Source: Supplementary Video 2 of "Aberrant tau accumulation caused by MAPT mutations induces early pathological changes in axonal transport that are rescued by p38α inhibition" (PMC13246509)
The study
The authors use two-photon microscopy through a cranial window to follow single fluorescent organelles in the cortex of living, lightly anaesthetised mice, and ask how mutant tau and inhibitors of the kinase p38 affect axonal transport.

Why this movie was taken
It illustrates the basic imaging and tracking method in a wild-type mouse, without mutant tau or drug. An AAV encoding BDNF-mScarlet (CamKIIα promoter, excitatory neurons) was injected into the secondary visual cortex (V2mm). The lateral parietal association cortex (LPtA), which receives axons from V2mm, was filmed 21 days later. Grey signal is BDNF-mScarlet, a marker of BDNF-containing secretory granules. It is the same recording as Supplementary Video 1, with TrackMate manual tracking overlaid: circles mark tracked spots and coloured lines their tracks. Single panel. By the methods, fields are 98.5 µm wide, about 100 µm deep, with frames averaged to 0.6 s. Playback is 20 fps (stated as 13×); stated scale bar 15 µm. No clock is visible.

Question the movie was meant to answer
Can individual BDNF-containing granules be followed over time in the living cortex, and how do they behave?

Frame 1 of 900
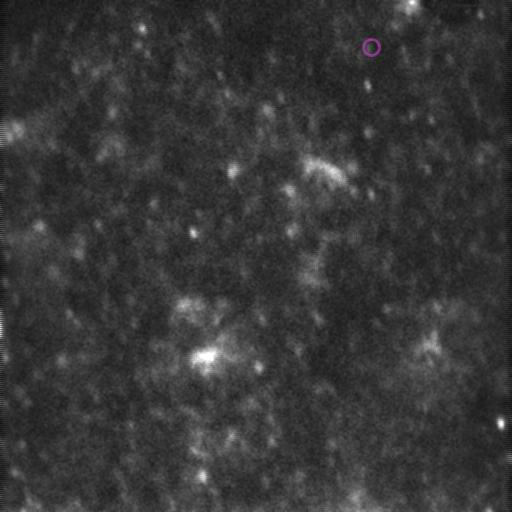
Excitatory neurons in V2mm package BDNF-mScarlet into dense-core secretory granules and ship them down long axons to LPtA, so the small spots scattered through this field are most likely granules, or clusters of them, inside those axons. The marker fills the cargo rather than the axon, so the axons' paths are mostly invisible until a moving granule traces them. From other work, kinesins (KIF1A, kinesin-1) carry such granules outward along axonal microtubules and dynein carries them back. Many granules pause or are captured at presynaptic boutons, where activity can trigger BDNF release. The recording, roughly nine to ten minutes long, tests whether single granules can be followed in healthy cortex, giving a baseline for the tau and p38 experiments.

At this moment the axons hold compact puncta of very different brightness, which fits varying cargo load, clustering and depth relative to the focal plane; each is blurred by diffraction, so a spot need not be one granule. The larger irregular patches are too big for single granules and may be accumulations, out-of-focus labelled processes or autofluorescence. Tracking has just begun on one very dim spot, with no path drawn yet. A single frame cannot tell which granules are moving and which are parked.

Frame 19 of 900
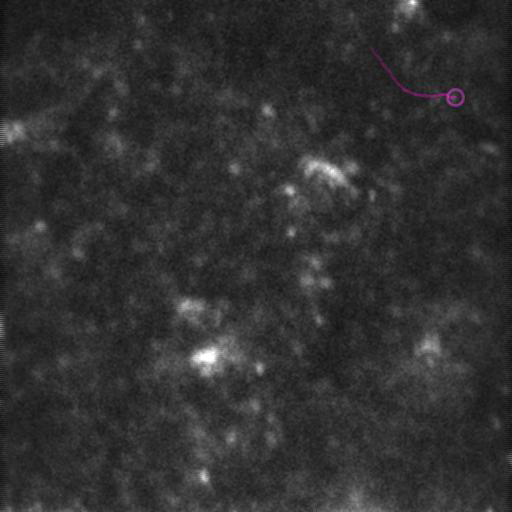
One granule is now being carried along an axon by microtubule motors: the tracked BDNF-mScarlet spot covers about 20 µm in roughly 11 s, averaging near 1.9 µm/s. Such sustained one-way movement is too fast and directed for diffusion. It runs at about 2.4 µm/s, dips to about 1.2 µm/s, picks up to about 2.5 µm/s and then slows to about 1 µm/s, without stopping fully or reversing. The slowing could reflect motor detachment, obstacles or a bouton, which this movie cannot separate. Its curved path probably follows a bend in the unlabelled axon. The speed fits fast transport by kinesin or dynein, but without knowing which way the axon points we cannot say which.

Meanwhile many other puncta and all the larger patches stay put, suggesting parked cargo or non-transport signal. Several initially bright puncta fade in place, some within a few seconds, while the background of the whole field also falls by about a fifth. Bleaching or a focus shift is therefore the likeliest cause, and BDNF release cannot be inferred.

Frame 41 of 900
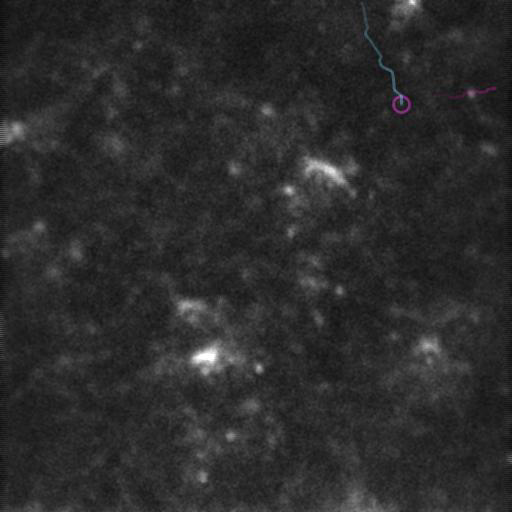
Axonal motors are now carrying a second tracked BDNF-mScarlet granule, so long one-way runs are not unique to the first. It enters at the field's edge and covers about 21 µm in roughly 11 s, with speed swinging between about 1 and 2.3 µm/s and no clear reversal. Small kinks in its path could be axon shape, tissue motion or tracking error.

The first granule keeps going at about 1.2 µm/s for another 7 µm, so its last slowdown was not capture. Its track then ends near the field's edge, which does not tell us that it stopped.

The second granule closely follows the first one's earlier route, then continues straight on where the first turned. This could be an axon branch point or two axons crossing.

The rest of the first granule's route also carries untracked cargo, in both directions. One punctum follows it outward at only about 0.6 µm/s, while another enters from the edge and runs back along the same line at about 2 µm/s until the two overlap. If this is a single axon, kinesin and dynein traffic share it; two overlapping axons remain possible. Most other puncta and the large patches stay in place.

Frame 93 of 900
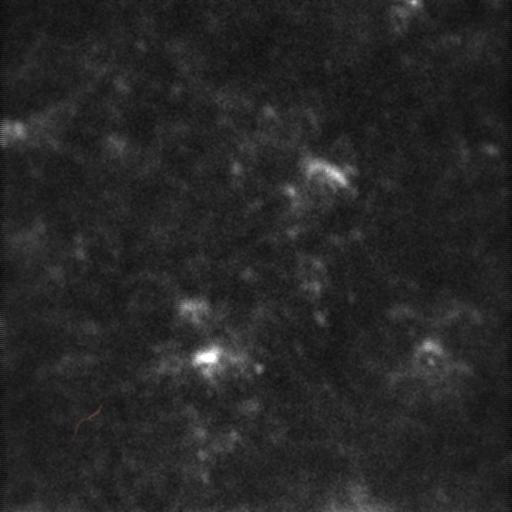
Motors keep moving BDNF-mScarlet cargo along several axons, with three tracked granules travelling at once for part of this interval. The second granule goes on for about 19 µm at 1.0-1.6 µm/s, easing to about 0.8 µm/s through a sharp turn, probably at a bend in its unlabelled axon. Its track ends beside the large curved patch, where it may have left focus, stopped or been hidden by the brighter signal.

Two more granules enter from one side. One crosses a corner of the field at about 2.5 µm/s and leaves. The other speeds up from about 1.0 to 1.6 µm/s before its track ends within the field, which does not show capture. Their separate routes suggest different axons, and speed varies both between granules and within a run, with no clear reversal.

The slow untracked punctum on the first granule's route continues outward after its overlap with the oncoming one, as expected if they passed each other. Tracking stops well before the end of the interval, but another dim untracked punctum travels nearly 20 µm through the middle of the field, so a gap in tracks is not a gap in transport. Several stationary puncta have dimmed further in place, still compatible with bleaching or focus drift rather than release.

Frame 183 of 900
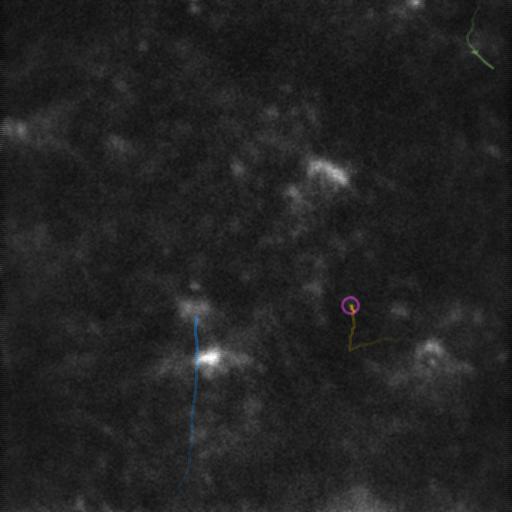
Tracked traffic resumes in a burst: after about 40 s without a track, three axons, probably separate ones, carry BDNF-mScarlet cargo almost together. Delivery had not stopped, though, because an untracked granule runs about 20 µm at near 2 µm/s late in that gap.

One tracked granule runs nearly straight for about 37 µm, reaching about 3 µm/s before slowing to about 2 µm/s. It passes beside the brightest patch without being caught, so that patch probably lies outside its axon. Its track ends at the next patch. A bright punctum just beyond that patch is a different granule crossing sideways at about 2 µm/s, so the first one's fate is unknown.

A second granule travels at about 2.4 µm/s, turns by roughly a right angle or more, then comes almost to a standstill. Here one spot becomes two: one part stays put for about 5 s while the other moves on untracked and fades from view. A cluster may have separated, or two granules may have been too close to resolve. A third granule slows to about 0.8 µm/s at a kink, and its track ends near the field's edge.

The large patches stay put, while the small punctum beside the brightest one fades gradually in place, still no evidence of release.

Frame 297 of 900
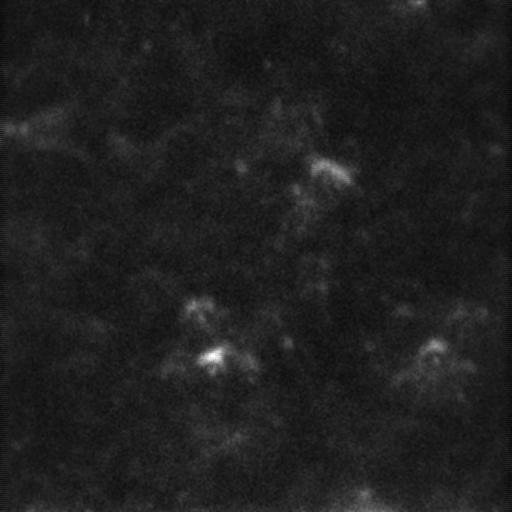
Axonal motors keep delivering BDNF-mScarlet cargo, and the granule that halted after its sharp turn was only pausing: it speeds back up to roughly 1.4-1.9 µm/s and runs over 30 µm further before its track ends. That argues against stable capture there.

Three new granules then follow separate routes, probably different axons. The fastest enters at the field's edge and covers about 38 µm at near 3 µm/s. Another travels at about 2 µm/s, falls to about 0.7 µm/s around a sharp bend and then recovers to about 1.7 µm/s, suggesting a local obstacle or weaker motor engagement there.

A third enters at another edge at about 2.2 µm/s and stops beside the ring-like patch. Its ring disappears, but the punctum remains at the same place for at least 24 s, to the end of this interval. This is a real arrest rather than a lost track. In other mouse cortical axons, dense-core vesicles pause more often at synapses (PMC9718525), so a bouton is a reasonable guess, but no synaptic marker is present here and release is not shown.

Tracking then falls quiet, yet untracked puncta are still moving, so traffic continues outside the manual tracks. The large patches stay put.

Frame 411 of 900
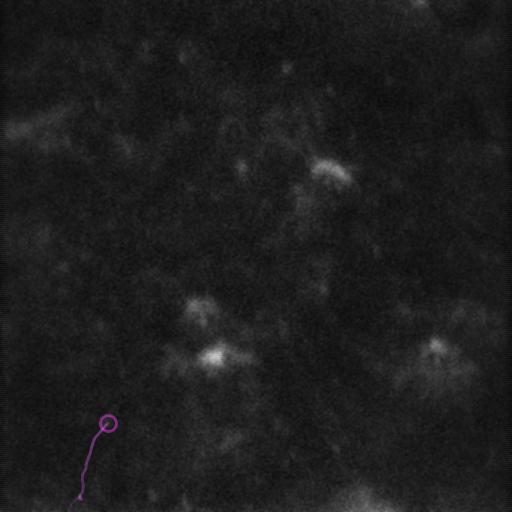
Axonal motors start another busy spell: five BDNF-mScarlet granules are tracked in just over a minute, after the earlier lull in tracks. All enter at the field's edges, so they are passing through or arriving. One heads roughly opposite to the other four, but axon orientation is unknown, so outward and return transport cannot be assigned.

The first covers about 35 µm at roughly 2.3 µm/s and crosses the diffuse patch at the field's edge without being held. The second runs about 40 µm at near 2.7 µm/s, its route becoming kinked, probably where its axon bends. Two shorter tracks end within the field. The latest granule stands almost still for about 5 s soon after entering, then accelerates to about 2.4 µm/s, a clear stop and restart; it has just neared the second granule's route, where axons may cross.

The granule parked beside the ring-like patch stays there while slowly fading, for about 50 s in all. One of the two shorter tracks then ends at almost the same place, but no parked punctum remains afterwards. The site may be where an axon leaves focus or where cargo pauses, and fading alone does not show release. None of the tracked granules clearly reverses, and the large patches remain in place.

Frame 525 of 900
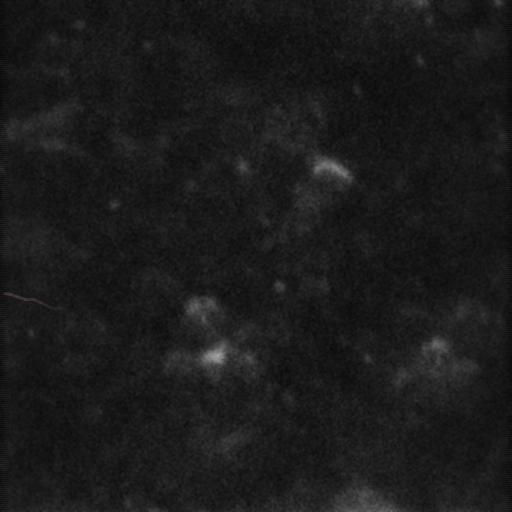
Axonal motors sustain the busy spell: the granule tracked at its start speeds up from about 1.7 to about 2.8 µm/s along a sweeping arc, so its whole run exceeds 60 µm, and four more tracked BDNF-mScarlet granules follow. Three of these enter at one edge; one slows from about 2 to 1.1 µm/s and soon leaves again, one moves at about 1.5 µm/s before its track ends in the field, and the third's track ends just short of the large curved patch, which does not prove delivery.

The fourth makes a similarly long run, nearly 60 µm at 2.3-3 µm/s, passing the brightest patch and leaving the field. Such steadiness suggests continuous motor engagement. Its track starts inside the field, so it either left a resting site or rose into focus. It crosses the arcing granule's route without either diverting, probably because two axons overlap there.

Tracking then lapses, yet several of the small untracked puncta are themselves travelling at about 1.5 µm/s for 10 µm or more. The lapse therefore belongs to the manual tracking and not to the axons. One central punctum and the large patches stay put.

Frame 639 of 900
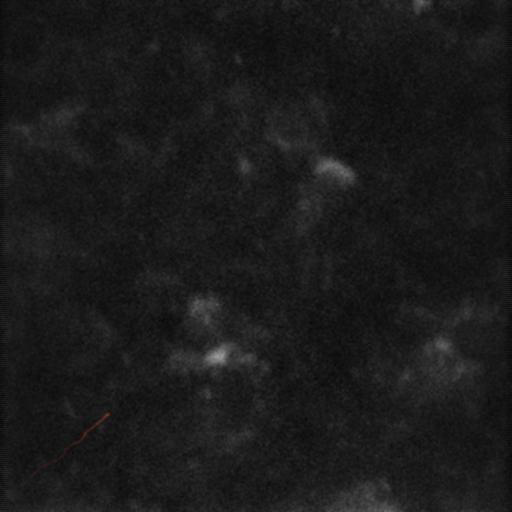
Axonal motors keep carrying BDNF-mScarlet cargo, with only three granules tracked in just over a minute, each on its own route and probably in a different axon. The first enters at one edge, bends through roughly a right angle and leaves at the neighbouring edge, covering over 20 µm at about 2 µm/s. Such bends, taken without doubling back, again suggest cargo confined to a curving axon. The second enters near a corner and turns before its short track ends. The third runs almost straight for about 25 µm, reaching 2.8 µm/s in the first half and slowing to about 1.2 µm/s before its track ends. Both of these tracks end within the field, so neither shows capture.

Transport has not really thinned as much as the tracks suggest. Several of the small puncta present at the start were already on the move and are gone within about 12 s, and other untracked granules travel 12-20 µm at about 1-2 µm/s, while one steady punctum and the large patches remain. The short-lived spots are therefore mostly passing cargo, although a slight focus change could contribute to the faintest.

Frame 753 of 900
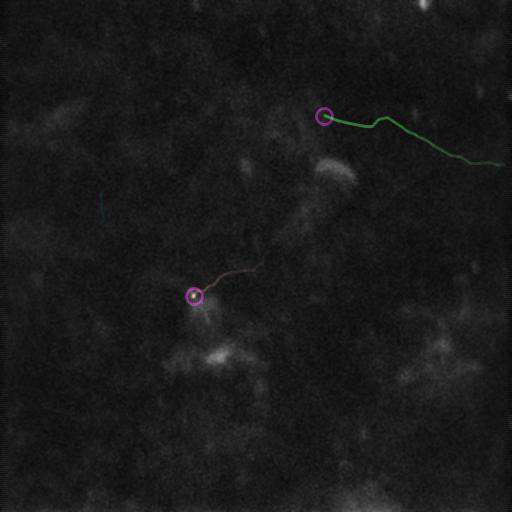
Axonal motors carry four tracked BDNF-mScarlet granules in just over a minute, with speed varying between them. The slowest makes the longest tracked run so far, at least 65 µm, in a stop-and-go manner: stretches at 1.3-2 µm/s alternate with brief dips to about 0.5 µm/s. It passes the large curved patch without being held, then comes to a near standstill beside the patch nearest the brightest one, where it has stayed about 8 s. Weaker motor engagement, an obstacle or a bouton could hold it there, and because it is still tracked, capture is unproven. It brightens manyfold on the way, peaks as it nears the patch and is already dimming while it stands. An axon crossing the focal plane explains this more readily than added cargo, and the dimming alone does not show release.

A second granule crosses the diffuse patch at about 2.5 µm/s, and its track ends where the slow granule later passes, so their axons may cross or share a branch there. A third, on a different heading, covers over 60 µm at about 2 µm/s before its track ends in the field. The last enters at about 2.4 µm/s and takes a kink without any clear reversal. Other granules move untracked, and the large patches stay put.

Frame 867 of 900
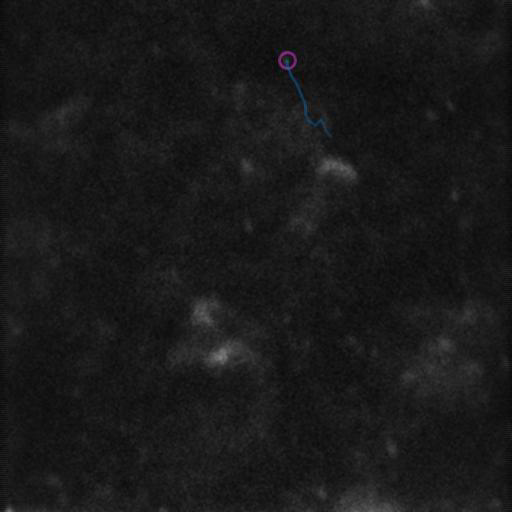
Axonal motors re-engage the slow granule: after about 12 s nearly still beside the patch, it moves on at about 1.3 µm/s on average, with further brief dips, and leaves the field. The standstill was a pause, not capture. Its tracked run now totals just over 100 µm with no clear reversal, as expected if one motor direction dominates. It dims steadily as it goes, which fits an axon running obliquely out of focus.

Another granule's track ends near the large curved patch, its fate unknown. Two more tracked granules move on separate headings. One runs about 20 µm out of the field; the latest covers about 19 µm at near 2.5 µm/s after a kinked start close to where that earlier track ended. It could be a restarting granule or different cargo.

Two untracked puncta halt around the patches. One appears on the patch near the brightest one, stays in place for nearly 30 s and fades. The other travels in toward the brightest patch at about 0.8 µm/s, then only creeps beside it for roughly 20 s before fading. These fit cargo arrested near this structure, perhaps at boutons, but focus drift could hide a departure and release is not shown. The large patches stay put.

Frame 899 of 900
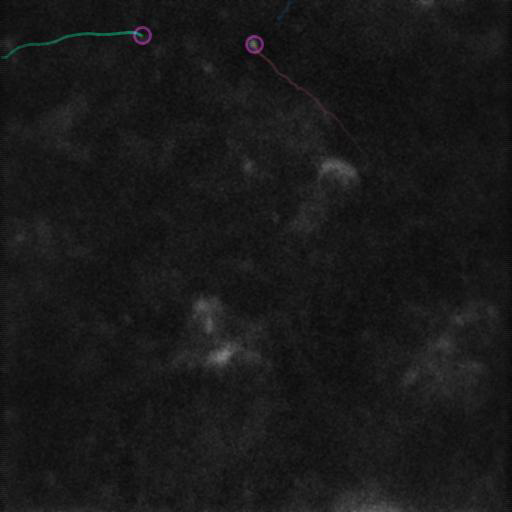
Axonal motors are moving BDNF-mScarlet granules to the very end of the recording, and the run that began with a kink shows stop-and-go transport. That granule covers about 8 µm at roughly 2.3 µm/s, stands almost still for about 2 s, then turns and leaves the field, so motors re-engaged or passed an obstacle after a short pause.

A second granule starts beside the large curved patch and travels about 30 µm. It holds near 2.4 µm/s, drops to about 1.5 µm/s just after crossing the first granule's route, then recovers to 2-2.4 µm/s. It looks more distinct during and after the slowing, which less motion blur or better focus could explain. A third enters from the edge and averages nearly 3 µm/s on another heading, probably in a separate axon. A punctum also reappears on the patch near the brightest one, at the place where one had rested earlier, so cargo may pause there repeatedly.

The second and third granules remain in transit at the end. The movie therefore shows that individual puncta can be followed in healthy cortex, with mostly one-way runs, brief pauses and some longer stops, while direction relative to the cell body and final delivery stay unresolved.

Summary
Excitatory V2mm neurons load BDNF-mScarlet into secretory granules, and microtubule motors carry these along axons in LPtA. Over about nine minutes, thirty puncta were tracked, averaging 1-3 µm/s without clear reversal, too fast and directed for diffusion. In other mouse cortical axons, dense-core vesicles average about 1.5 µm/s outward and 1.0-1.1 µm/s inward (PMC9718525). Curved routes probably trace unlabelled axons. Tracks lapsed after about 45 s, returned as three nearly simultaneous runs at 1.4-1.6 minutes and were busiest from about 3 to 5 minutes. These lapses are not pauses in transport, because dozens of untracked puncta also made directed runs of 10 µm or more, some during the lapses. Granules slowed or paused, then moved on. One stood nearly still for about 12 s beside a large patch near 7.5 minutes, then left the field after just over 100 µm. Another stopped beside the ring-like patch and stayed for about 50 s while fading. Two more were still in transit at the end. Many stationary puncta faded during the first minute, probably through bleaching or focus drift, while the larger patches persisted but dimmed later. From other work, kinesin and dynein drive opposite directions, but axon orientation is unknown here.

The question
The movie answers the question partly. It clearly shows that individual moving puncta can be followed in living cortex: frames 1-41 show the first two long runs, frames 655-807 a track of just over 100 µm, and frames 867-881 a run, a pause of about 2 s and a restart. Tracked granules show mostly one-way, stop-and-go movement at variable speed. Manual tracking covers only part of the traffic, so neither the mobile fraction nor the timing of deliveries can be read from the tracks. Diffraction prevents proof that each spot is one granule, and one tracked spot did resolve into two (frames 171-181). Outward versus return direction, lasting capture and release remain unresolved.

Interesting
First, two granules shared a route and then diverged (frames 19-41), and on the first one's onward path two untracked puncta moved in opposite directions (frames 35-41). This could be a branching axon with two-way traffic, or overlapping axons. The opposed movement is well supported, the single axon is not; a sparse axonal fill in a second channel would decide.

Second, cargo repeatedly halted near large patches: the 12 s pause that ended in a restart (frames 739-759), the stop beside the ring-like patch (frames 257-341), and two untracked puncta that rested for about 20-30 s (frames 801-859). The stops are well supported, their cause is not. A bouton, a mitochondrion or a motor switch could explain them, and fading could be focus drift rather than release. Co-imaging synaptophysin or mitochondria, with a pH-sensitive BDNF reporter, would help separate these.

Third, small stationary puncta faded within a minute while the large patches held their signal (frames 1-93). The patches may be deeper-extending structures or autofluorescent lipofuscin, more tolerant of focus drift or bleaching; release from the puncta is possible but unsupported. I am confident of the difference, not its cause. Uninjected controls, z-stacks and varied laser power would test these options.

